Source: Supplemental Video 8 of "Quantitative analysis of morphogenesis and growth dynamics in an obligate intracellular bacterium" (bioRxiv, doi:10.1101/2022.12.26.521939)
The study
The authors develop quantitative methods to study cell wall composition, shape, division and growth of Rickettsia parkeri, a bacterium that multiplies only inside host cells.

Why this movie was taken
It belongs to an imaging plate-reader assay in which bacterial fluorescence is followed over time, used here to check a strain carrying a tagged division protein against a strain making TagBFP only. Live human lung epithelial cells (A549) were infected for 24 h before imaging with R. parkeri carrying one plasmid that encodes cytoplasmic TagBFP (two gene copies) and ZapA-mNeonGreen. Single panel, BFP channel only: blue reports TagBFP in the bacteria; host cells are unlabelled and mNeonGreen is not shown. 20x objective, 33 °C, 5% CO2, an image every 3 h for about 55 h; file frames may repeat. The printed clock (h:min:s) starts with imaging, not infection. Scale bar 100 µm.

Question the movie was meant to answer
How does the bacterial BFP signal in the infected culture behave over time in the strain that also makes ZapA-mNeonGreen?

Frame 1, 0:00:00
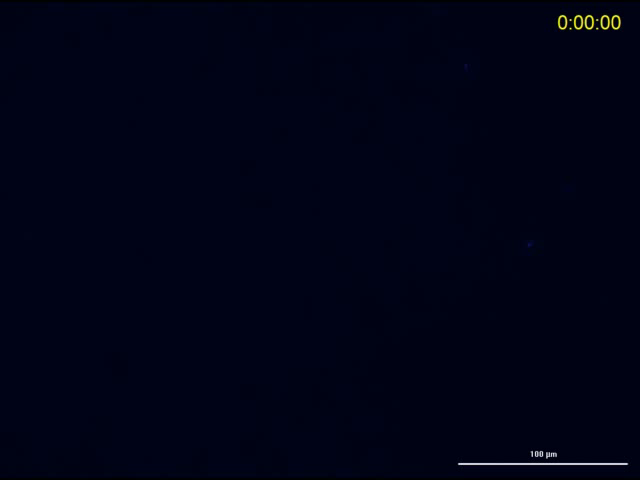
Rickettsia parkeri multiplies only inside host cells, here A549 lung epithelial cells that are unlabelled and so invisible. In other work, the bacterium enters by induced uptake, escapes its vacuole and divides in the cytosol, drawing nutrients from the host. It can also polymerise host actin to move and push into neighbouring cells, so an infection can grow within one cell and spread through the layer. These bacteria carry a plasmid making cytoplasmic TagBFP, so summed TagBFP should roughly track bacterial mass, although expression per cell, plasmid retention and bleaching also affect it. The same plasmid makes ZapA-mNeonGreen; ZapA binds FtsZ and helps hold the division ring together at midcell. Extra, tagged ZapA could disturb division, and the experiment asks whether the TagBFP signal still rises over about two days.

After 24 h of infection, the bacterial population is still sparse or dim: TagBFP rises above background at only two tiny foci tens of micrometres or more apart, with perhaps a third, fainter one. Each focus spans a few micrometres, so it is probably one bacterium or a small cluster, which 20x cannot resolve. Other bacteria may lie below detection, so the dark areas need not be uninfected. Growth cannot be judged yet.

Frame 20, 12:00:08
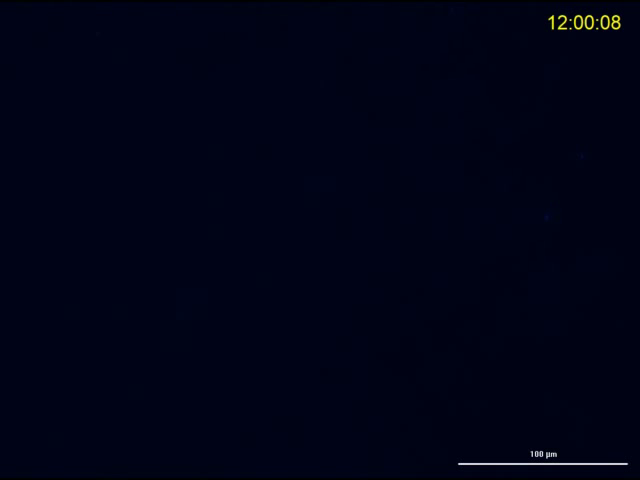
The bacterial population shows no detectable net growth over these 12 h: TagBFP remains confined to one or two tiny foci. The most persistent focus brightens slightly at 9 h and then dims again, so there is no sustained rise. In other work, R. parkeri doubles roughly every several to ten hours, so one or two divisions could have occurred, but a few extra dim bacteria would probably stay below detection. The distant second focus fades by about 3 h, perhaps through bacterial death, loss of TagBFP or movement out of focus.

If it is the same focus throughout, the persistent one shifts about 30 µm by 6 h, then partly back. A faint focus at 12 h lies about 40 µm from it, as the possible third focus did at the start, hinting that both were displaced together by host-cell migration or field drift. Actin-based motility is usually micrometres per minute, too fast to follow at this sampling. Any effect of ZapA-mNeonGreen on division cannot be judged here.

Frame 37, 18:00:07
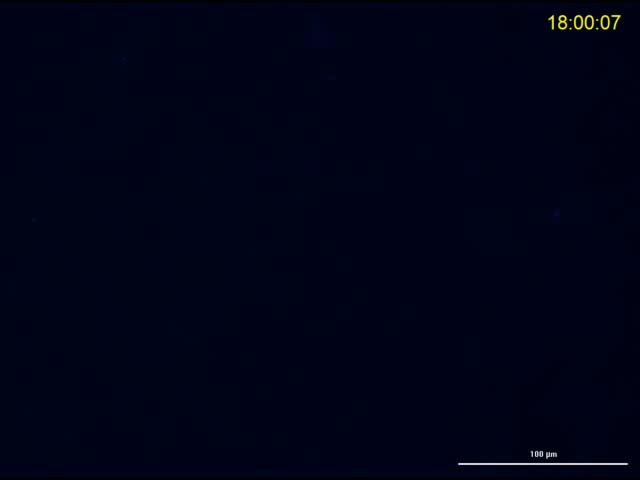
The infection probably begins to become detectable at more sites: by 18 h, about 42 h after infection, TagBFP rises faintly above background at three or four places besides the persistent focus. These lie roughly 150 to 300 µm from it, many cell widths away, so they are more likely separate early infections whose bacteria have multiplied enough to be seen than offspring spread from that focus. One site already had a very faint signal at 12 to 15 h, which fits gradual accumulation. Brighter TagBFP per bacterium or a change in focus could also contribute, and the signals are close to the compression limit.

The persistent focus shifts only about 6 µm and does not clearly brighten, while its fainter neighbour dims and a diffuse patch seen at 15 h is gone by 18 h. Meanwhile the faint glow over the whole host layer edges up at each time point from 12 h, as would happen if many bacteria too dim to resolve were accumulating, although autofluorescence could do the same. Growth in resolved foci is therefore at most modest and uneven, and a lasting rise is needed to confirm it.

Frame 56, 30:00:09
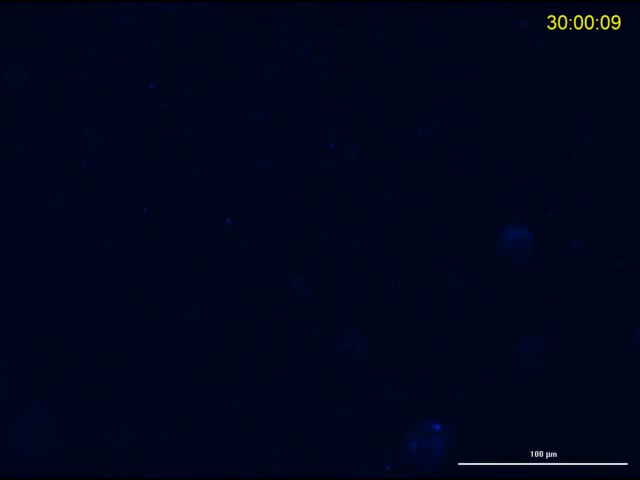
The bacterial population now gives its first convincing rise. The faint glow across the host layer climbs at every time point, roughly doubling between 18 and 24 h and doubling again by 30 h (about 54 h after infection), as unresolved bacteria accumulating throughout the layer would produce. Resolved foci lag behind: they stay few through 24 h, then by 27 to 30 h ten or more are detectable, several brighter than before. Multiplication in separate host cells probably explains this. One site first noted at 18 h recurs nearby and is distinct by 27 to 30 h, whereas the persistent focus fades below detection at 24 h and is only faintly present again near its place at 27 h, so growth, or focus, is uneven.

Signal also fills diffuse, rounded patches about 20 to 25 µm across, the size of a rounded A549 cell; one contains a bright focus. They may be infected cells above the focal plane, or dying cells with autofluorescence or released TagBFP. In the companion phase-contrast movie, rounded cells are appearing in the layer, but beneath the main 27 h patch the cells look flat, which fits a loose cell lying above them. That patch is absent from its place at 30 h, and another appears about 100 µm away. The patches supply only a small share of the total signal so far, and division defects cannot be assessed.

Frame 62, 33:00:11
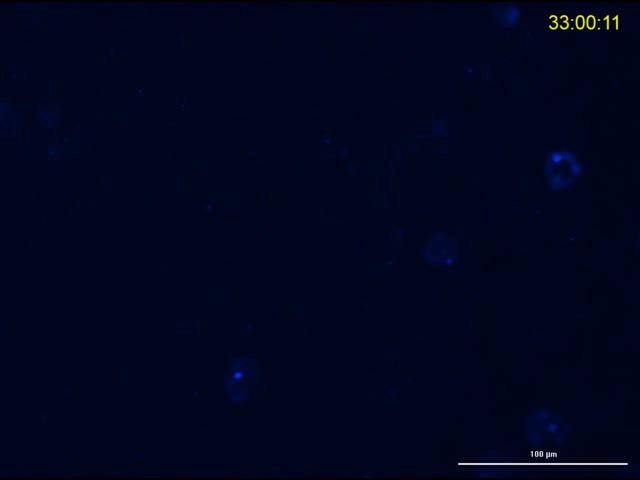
The most conspicuous change over these 3 h is in rounded host cells, although they carry only part of the rise: most of the added TagBFP-channel signal is a faint glow spread over the whole layer, which grows by about a quarter to a third. About five clear rounded bodies, 20 to 25 µm across, are now visible, and several contain a compact bright focus. None clearly matches a 30 h body in position, which supports the idea that they are loosely attached or floating cells that drift between images.

One body is a ring around a dark centre about 8 µm wide, with its brightest spot on the rim. Signal confined to the cytoplasm around a nucleus or large vacuole would produce this, and R. parkeri does replicate in the cytosol (PMC9237051). The foci are probably bacterial clusters, but the diffuse glow in the bodies could be autofluorescence or TagBFP leaking from lysed bacteria in a dying cell. Sharper focus may also add brightness.

A few small foci recur within about 15 µm of their 30 h sites, without brightening; one has dimmed. Growth of resolved foci outside the rounded cells is therefore not evident over this interval, while the rising general glow leaves room for bacteria too dim to resolve.

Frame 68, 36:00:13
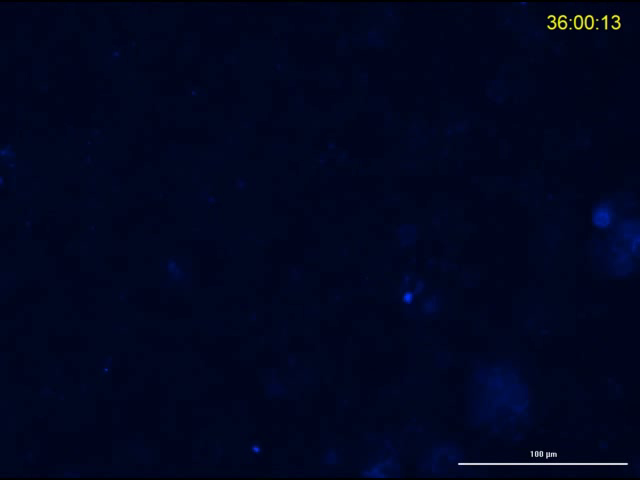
Bacterial signal probably rises across the infected layer in this interval, alongside continuing host-cell rounding and detachment. The faint general glow grows by more than two fifths in 3 h, and dim compact foci roughly double in number; the glowing bodies supply only about a tenth of the total. Accumulating bacteria in many cells would do this, though autofluorescence from dying cells may add to it. None of the five rounded bodies at 33 h keeps its place or form, and the ring-shaped one is no longer recognisable. New signal lies 30 to 50 µm from several of their old positions, so drift and replacement cannot be told apart.

The signal now takes more varied forms. A compact body about 11 µm across, too small for a whole A549 cell, sits beside a larger glowing mass; it could be a fragment of a dying cell or a defocused bacterial cluster. A blurred patch about 35 µm wide is probably an out-of-focus cell or clump; the companion phase movie shows blurred, out-of-focus material there too. Elsewhere, a bright focus with fainter lobes may be bacteria in a collapsing cell, and another bright focus has no evident glow around it, fitting a dense bacterial cluster.

At least two small foci recur within about 5 µm without brightening, so the rise comes from additional sites and general glow rather than from these.

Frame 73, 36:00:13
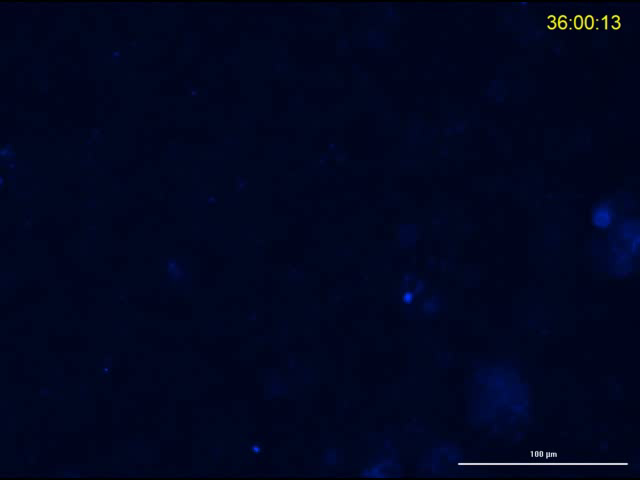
The infected culture has not moved on: the clock still reads 36:00:13, so this is the same exposure shown again and says nothing new about bacterial growth, spread or host-cell death. The dense bacterial clusters, the compact body beside its glowing mass and the blurred patch all keep their place, form and brightness.

The repeat does show how far the weakest TagBFP signals can be trusted. A few of the faintest specks and hazes sharpen, soften or vanish although no time has passed, so those differences come from compression. Readings that rest on barely visible specks should be held loosely. The persistent focus is on firmer ground: its peak fell by about half between 9 and 12 h, far more than it varies between repeats of one exposure, although a focus change rather than loss of bacteria could explain it. The climb in general glow and the several clearly bright foci and rounded bodies from 27 h onward are well above this flicker and still stand.

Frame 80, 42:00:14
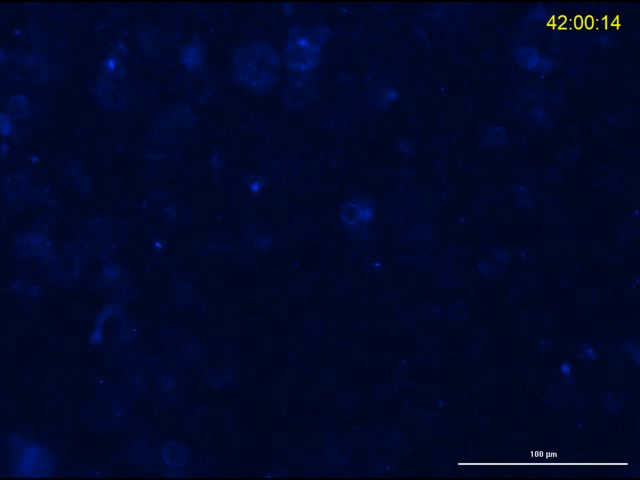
The infected culture shows its broadest rise in TagBFP-channel signal so far, mostly between 39 and 42 h (about 66 h after infection). Signal above the starting level grows by about half in those 3 h, compact foci more than double in number, and the glow increases even between the bright bodies. Bacterial accumulation in more host cells probably explains most of this, since the glowing rounded cells add only about a quarter of the new signal. The bright masses of 36 h are gone by 39 h, replaced by fainter rounded cells. By 42 h a dozen or more glowing bodies are visible, unevenly spread.

Some bodies, up to about 27 µm across, have a mottled interior, and several carry a bright focus inside or at the edge, as dense bacterial clusters in or on dying cells would. Two smaller rings, roughly 12 to 16 µm wide, and a curved band could be cytoplasm pressed around a vacuole or nucleus, or membrane blebs. The companion phase movie shows many rounded and blurred, loose cells by now, so autofluorescence from dying cells or a focus shift may inflate the rise.

One bright focus stays within about 5 µm between 39 and 42 h, and a dim one nearly holds its place; neither clearly brightens, so the increase comes from new sites rather than from these.

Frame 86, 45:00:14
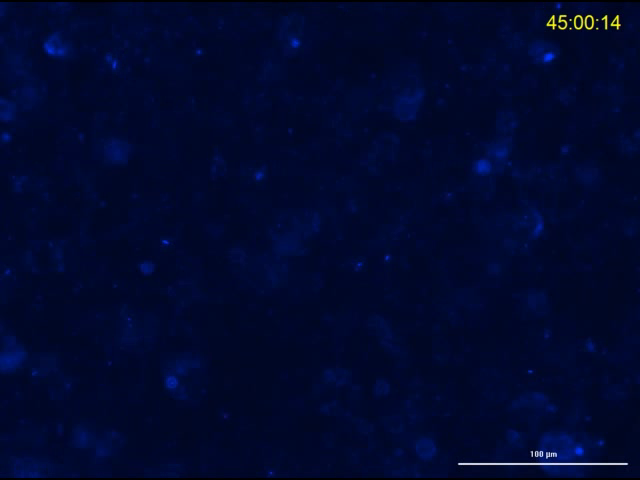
The infection keeps rising rather than holding level: TagBFP-channel signal above the starting level grows by about a fifth over these 3 h, more slowly than in the previous interval, and compact foci become about a quarter more numerous. The share in large glowing cells falls, so the increase lies in the foci and in the glow across the layer. Continued bacterial accumulation probably explains it, with autofluorescence possible. The mottled bodies, the ring-shaped body and the curved band are gone from their places, and new crescents, hazy cells and a compact mass about 10 µm wide appear elsewhere. This again fits loose, dying host cells drifting through the focal plane.

Bacteria in attached cells are probably better represented by the foci that stay put. At least four recur within about 2 to 7 µm, the brightest of them without clear brightening. Near one of these, two small foci now lie about 17 µm apart, each about as bright as the single focus at 42 h. That is too far for division alone, so daughters may have separated by actin-based motility, or a second bacterium may have brightened or come into focus.

A small ring, about 8 µm wide, at the edge of a hazy cell could be a bleb or vacuole.

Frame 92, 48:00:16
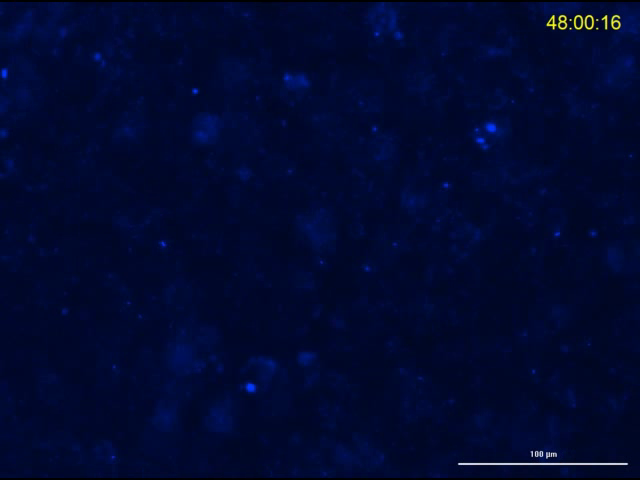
The infected culture is still gaining signal at 48 h (about 72 h after infection), but the rise is slowing: TagBFP-channel signal above the starting level grows by less than a tenth in 3 h, while dim compact foci become about a fifth more numerous. Fewer healthy host cells could be limiting further bacterial growth, since the companion phase movie shows most of the layer now rounded or granular; loss of detached cells could also hide bacteria. The bright rounded bodies and crescents of 45 h are gone from their places. Near one pair of them, four foci now lie within about 15 µm, the largest about 6 µm across, in a faint haze. These could be dense bacterial clusters within one host cell or fragments of a dying one, and either could have drifted in. Another bright focus borders a hazy cell, as seen before.

Among foci that stay put, one shifts about 6 µm and looks clearly brighter, possibly from bacterial growth, though sharper focus could do the same. Others recur within about 2 to 4 µm without brightening, and one dims. The pair about 17 µm apart at 45 h may persist as two dimmer foci about 21 µm apart. If so, this small change gives no support for rapid actin-based separation and suits two separate, nearly stationary bacteria or clusters better.

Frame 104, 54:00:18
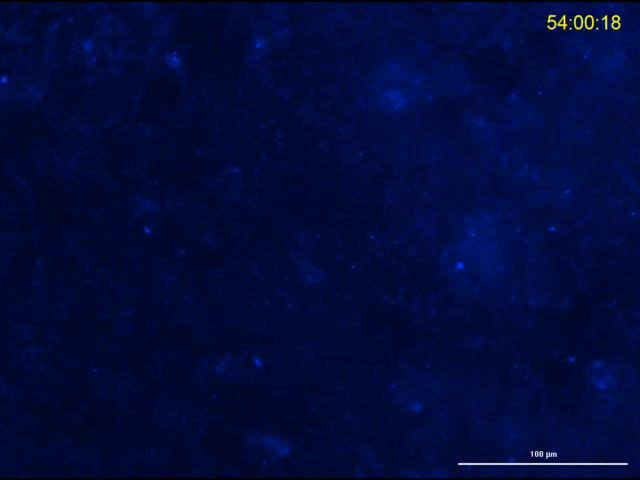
Compact bacterial foci level off by 54 h (about 78 h after infection), while total TagBFP-channel signal still jumps. Foci are scarcely more numerous than at 48 h, and among those that recur, brightening and dimming are about equally common. Signal above the starting level nevertheless grows by about two fifths, nearly all of it from a broad haze that veils half the field at 54 h; the other half gains only about a tenth. Out-of-focus floating cells, autofluorescence or TagBFP released from lysed bacteria could raise this without more bacteria. The companion phase movie shows host cells rounded or granular over most of the field, which fits any of these.

A bright body about 12 µm across appears at 51 h and is gone at 54 h, as drifting dead cells or fragments would be. The cluster of four foci becomes a pair about 14 µm or more away, then disappears, so its earlier brightness was not lasting local growth. The two foci about 21 µm apart at 48 h still fit two nearly stationary bacteria or clusters: at 51 h one is matched in place and the other within about 8 µm, with a third focus newly visible nearby.

Overall, TagBFP rose late but steeply from about 18 to 42 h, then slowed. Whether tagged ZapA limits growth requires the TagBFP-only comparison.

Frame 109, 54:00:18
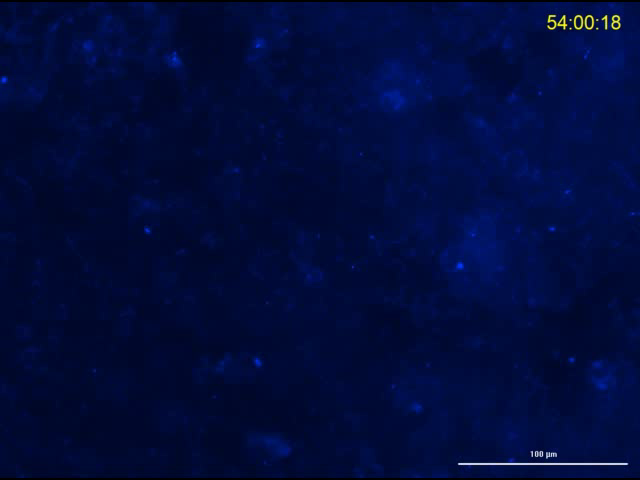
The infected culture has not moved on: the clock still reads 54:00:18, so this is the last exposure shown again, and it adds nothing about bacterial growth, spread or host-cell death. The compact TagBFP foci, including the brightest one at the edge of a hazy patch that may be a defocused host cell, keep their place and brightness, as do the larger glowing bodies.

Only the weakest signals differ. A faint ring about 15 µm across and parts of the broad haze soften or break up although no time has passed, so compression alone can alter such detail. The haze as a whole persists at the same strength, but its fine texture should not be read as bacteria or as host-cell structure. The late, steep rise in signal, its slowing after about 42 to 45 h and the final one-sided haze all rest on changes far larger than this flicker, so those conclusions are unchanged.

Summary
R. parkeri grows only inside host cells, so its TagBFP should roughly track bacterial mass, modified by expression, plasmid retention and bleaching. At clock 0 (24 h after infection), only two or three foci were detectable, and nothing clearly rose through 9 to 12 h. From about 12 h the faint glow across the host layer climbed at every time point, and new, widely spaced sites appeared by 18 h, suggesting separate infections approaching detection. Ten or more foci were visible by 27 to 30 h, and compact foci then multiplied, more than doubling between 39 and 42 h. The rise slowed after 42 to 45 h. By 54 h compact foci had levelled off, while a one-sided haze lifted the total again.

From 27 h, diffuse rounded bodies the size of A549 cells also glowed, some containing bright foci. They rarely kept their places between images, as loosely attached, dying cells might. They supplied only about a tenth of the total signal at most times; most of it was glow spread over the layer. The companion phase-contrast movie shows a flat layer at the start, rounding from about 24 to 30 h, and mostly rounded or granular cells by 48 to 54 h. Host death, released TagBFP, autofluorescence and focus may therefore contribute to the later signal alongside bacterial growth.

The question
Largely answered for this field. TagBFP signal stays near background for about 12 h, then rises roughly exponentially to about 42 h, slows, and is still rising at 54 h, as the frames at 0, 30, 42, 48 and 54 h show. With the starting background subtracted, total signal doubles about every 6.5 to 7.5 h up to 42 h. This is only a rough figure: early values lie close to the display floor, and diffuse glow cannot be separated from bacteria. The last jump, from 51 to 54 h, is mostly haze on one side and should not be read as growth.

The TagBFP-only companion movie follows nearly the same curve, with a doubling of about 8 to 9 h by the same measure and similar numbers of foci late on. Bacteria carrying the ZapA-mNeonGreen plasmid therefore show no sign of slower accumulation here. One field per strain cannot establish a small difference, and division itself cannot be judged without higher magnification.

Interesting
1. Rounded host-sized bodies, several with a bright focus, appear from 27 h. Infection may be killing or detaching heavily loaded cells; in other work, Vero cells infected with R. parkeri were at least 90% rounded when collected at 3 days (PMC5933787). The TagBFP-only strain shows similar glowing bodies and rounding, so tagged ZapA is not needed for them. Confidence is high for rounding, moderate for infection as the cause. A death dye and uninfected controls in the same channel would test this.

2. Some foci recur near the same place for hours without clearly brightening while many others appear elsewhere. Bacteria may differ in growth, plasmid retention or TagBFP expression, or daughters may spread away. Confidence is moderate for the unevenness, low for its cause. Confocal tracking at minute intervals, with antibody staining for all bacteria, would separate these.

3. At 45 h, a few compact foci look elongated, roughly 4 to 5 µm long. Foci in the TagBFP-only strain have a similar length (median about 4 µm in both) and are elongated about as often, so the shapes give no sign of filaments from disturbed division. Neighbouring bacteria or unseparated daughters blurred together are enough to explain them. Confidence is low at 20x with compression. High-resolution imaging of cell outline, septa and ZapA-mNeonGreen in both strains would decide.

